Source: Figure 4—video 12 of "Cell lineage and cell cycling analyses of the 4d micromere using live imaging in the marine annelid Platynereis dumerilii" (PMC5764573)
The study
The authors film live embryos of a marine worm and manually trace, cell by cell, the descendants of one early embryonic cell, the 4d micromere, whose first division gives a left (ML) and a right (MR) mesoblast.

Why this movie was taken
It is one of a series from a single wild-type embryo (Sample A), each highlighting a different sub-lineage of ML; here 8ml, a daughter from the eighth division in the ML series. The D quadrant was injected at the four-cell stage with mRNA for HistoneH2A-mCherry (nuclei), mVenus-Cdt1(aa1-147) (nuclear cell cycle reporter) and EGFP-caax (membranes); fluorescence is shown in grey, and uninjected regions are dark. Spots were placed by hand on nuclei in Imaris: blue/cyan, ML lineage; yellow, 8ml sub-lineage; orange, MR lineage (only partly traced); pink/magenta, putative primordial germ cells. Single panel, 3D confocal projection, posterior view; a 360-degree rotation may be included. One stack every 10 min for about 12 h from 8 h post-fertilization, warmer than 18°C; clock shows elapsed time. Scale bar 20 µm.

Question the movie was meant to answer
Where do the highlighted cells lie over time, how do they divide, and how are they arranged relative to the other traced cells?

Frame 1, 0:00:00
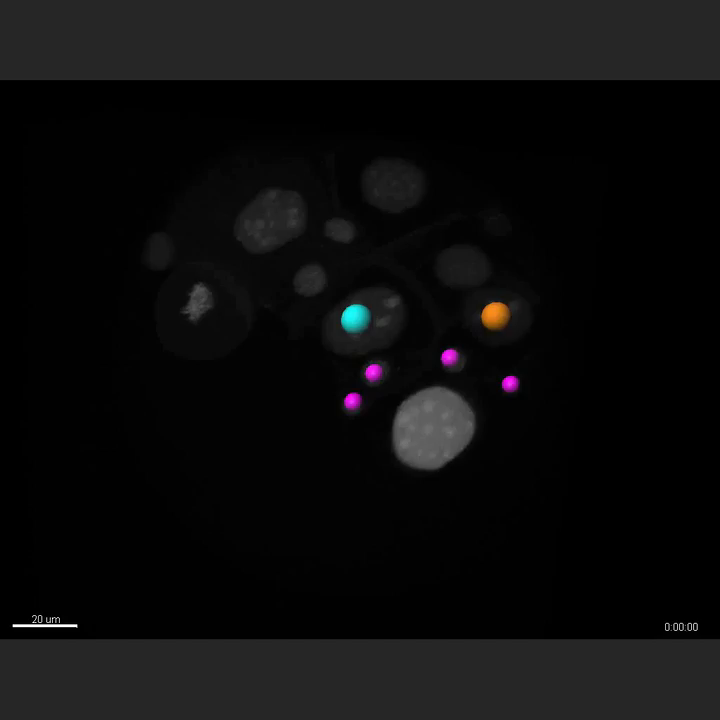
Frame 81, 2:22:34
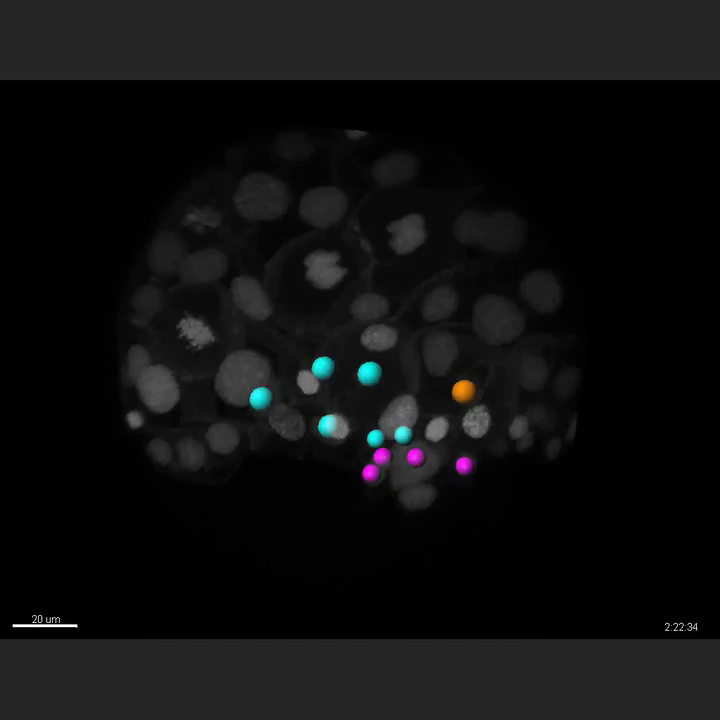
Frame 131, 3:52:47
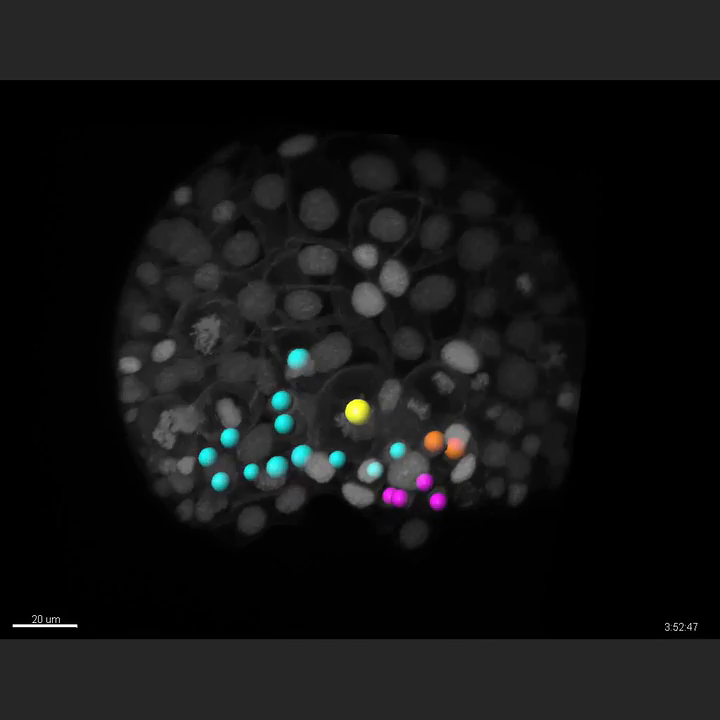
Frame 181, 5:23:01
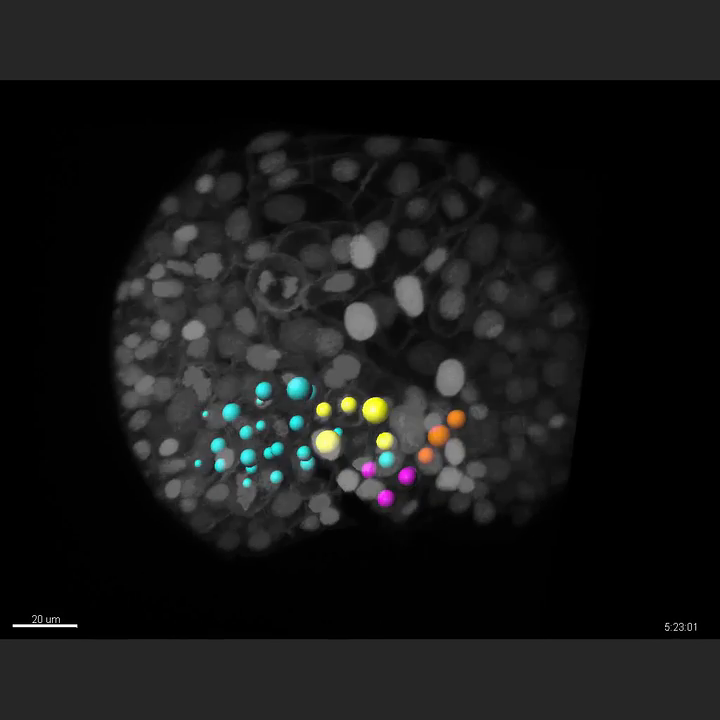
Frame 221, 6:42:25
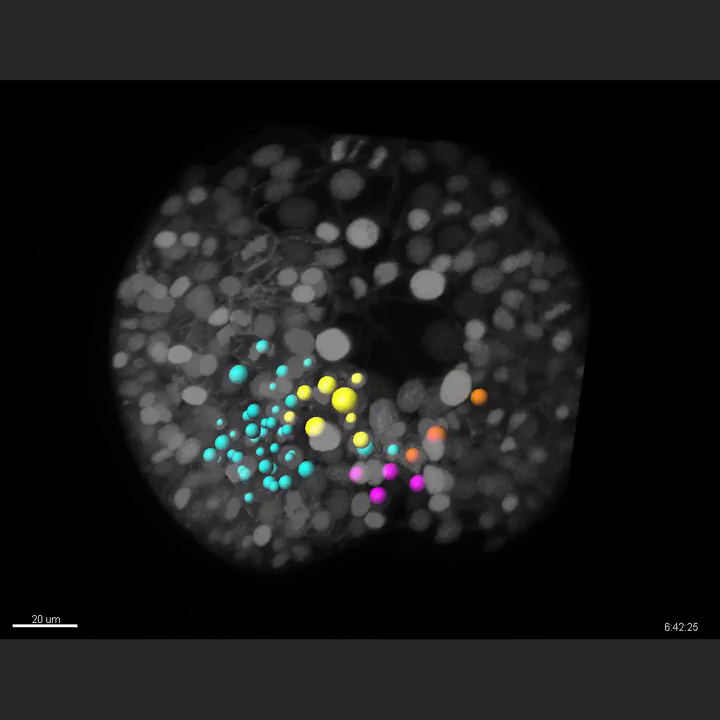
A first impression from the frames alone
The germ cells close up abruptly within about half an hour, soon after 4D divides. Seen: before and just after 4D's mitosis (about 2:08), one germ cell sits well apart on the MR side. By 3:13 it has joined the others while the marked MR nuclei have barely shifted, so whole-embryo rotation is an unlikely cause. The visible spread roughly halves, from nearly 30 to about 15 micrometres by the scale bar. Inference: 4D's rounding and division may remove a large cell that held the two pairs apart, or may pull them together. Active migration is the alternative. The notes report gathering but do not link it to 4D or show how sudden it is.

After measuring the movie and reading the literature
Worm germ cells close up in two jumps
In the one worm embryo that could be measured, four future germ cells stayed about 35 micrometres apart for over an hour, then closed to about half that in two jumps, the first during a giant neighbour's division and the second about 50 minutes later; what drives this was not tested.

What is missing comes first. The closure was measured in one embryo, 4D was never perturbed, and neither other embryo confirms the second closure. The movement is established; its cause is not.

Platynereis sets aside four putative germ cells before gastrulation, two from each mesoblast, beside the huge 4D macromere. The first reader saw them close up soon after 4D divides. In the main movie their widest projected spacing falls from 29-31 µm (frames 81-91) to 17 µm (frame 109) and stays low. Because rotation could mimic this, I combined posterior and lateral movies of the same embryo; approximate 3D spacing falls too. The small nuclei themselves gather in the untagged colour movie, making a spot swap unlikely.

The timing is richer than described. The cells first approach from 54 to 33 µm in 40 min, before 4D divides. They hold at 34.6 ± 1.0 µm from 0:50 to 2:00, drop to 26.9 µm at about 2:10 with 4D in mitosis, rebound to 29-31 µm, then drop to 21.9 µm at 3:00 and 19.6 µm at 3:10. Each drop is about 9 µm against a median step of 2.1 µm. Two steps fit better than a line, with breakpoints chosen on the same data.

Between the drops a large lobed nucleus, which I infer is the bigger 4D daughter, lies in the gap; when the gap closes it is no longer there. Removal of an obstacle would explain the 50-min delay, at about 40%.

Several results speak against that reading. Figure 6 shows ML dividing near both steps, at about 2:20 and 3:00-3:10, although its earlier divisions during the plateau had no such effect. Neighbouring traced cells also contract by about 15% in 2D at the first drop, so that step is not special to germ cells; across frames 97-103 in the second drop the same pair does not contract. In Sample B a possible dip occurs at 4D mitosis (105 to 77 px, then 99), but in 2D and with my own cell identification; no closure follows within 36 min, and a large nucleus stays at the surface much longer. Sample C could not be scored. Epiboly alone and active migration remain possible.

The paper already reports that the cells move together, cluster and travel by epiboly, and Figure 3 prints both states. Rebscher et al. describe the cells' origin and cluster without live dynamics. What is left as new is the stepwise timing in one embryo and an untested link to 4D.

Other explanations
(1) General epiboly/convergence with coincidental timing, about 30%. For: paper attributes the vegetal movement to epiboly; neighbours contract at the first drop. Against: plateau; the neighbouring pair did not contract across frames 97-103.
(2) ML (and perhaps MR) mesoblast divisions pulling or rearranging the cells, about 15%. For: ML divides at about 2:20 and 3:00-3:10. Against: ML also divides at 0:40, 1:10 and 1:40 without a comparable drop in the plateau.
(3) Active germ-cell migration, about 10%. Protrusions not resolvable at 10-min sampling; neither shown nor excluded.
(4) Rotation/projection or spot reassignment, about 5%. Against: 3D spacing falls too, and the dim nuclei themselves are seen to gather in the untagged colour movie. The first step of the movie (54 to 38 µm) is less secure.
(5) Traction from 4D cytokinesis: fits the dip and rebound at 2:10, not the second step.

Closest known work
PMC5764573 (source, opened): same embryo; reports gathering and clustering. Left as new: the plateau, the two steps and their times, in one embryo. PMC3348064 (Rebscher 2012, passages opened): the four PGCs bud toward the blastopore and form a cluster by 24 hpf during epiboly; no live dynamics. PMC4008618 (passages opened): actin-rich MAPK-active small cells touching macromeres at the blastopore at 14-15 hpf; germ cells not tracked. PMC4673862 and PMC3724503 (Crepidula): search results only, not opened.

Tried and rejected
Rigid rotation as the cause (rejected). A single abrupt event (two steps instead). Constant approach over 0:50-4:10 (poorer fit). Replication: Sample B gives only a dip (109, 105, 77, 99, 94 px; no µm calibration, my cell identification) and no second closure; Sample C too crowded. Germ-cell-only contraction at the first drop (not supported: neighbours contract 15%). Outline width as a scale check was uninformative because it grows with brightness.

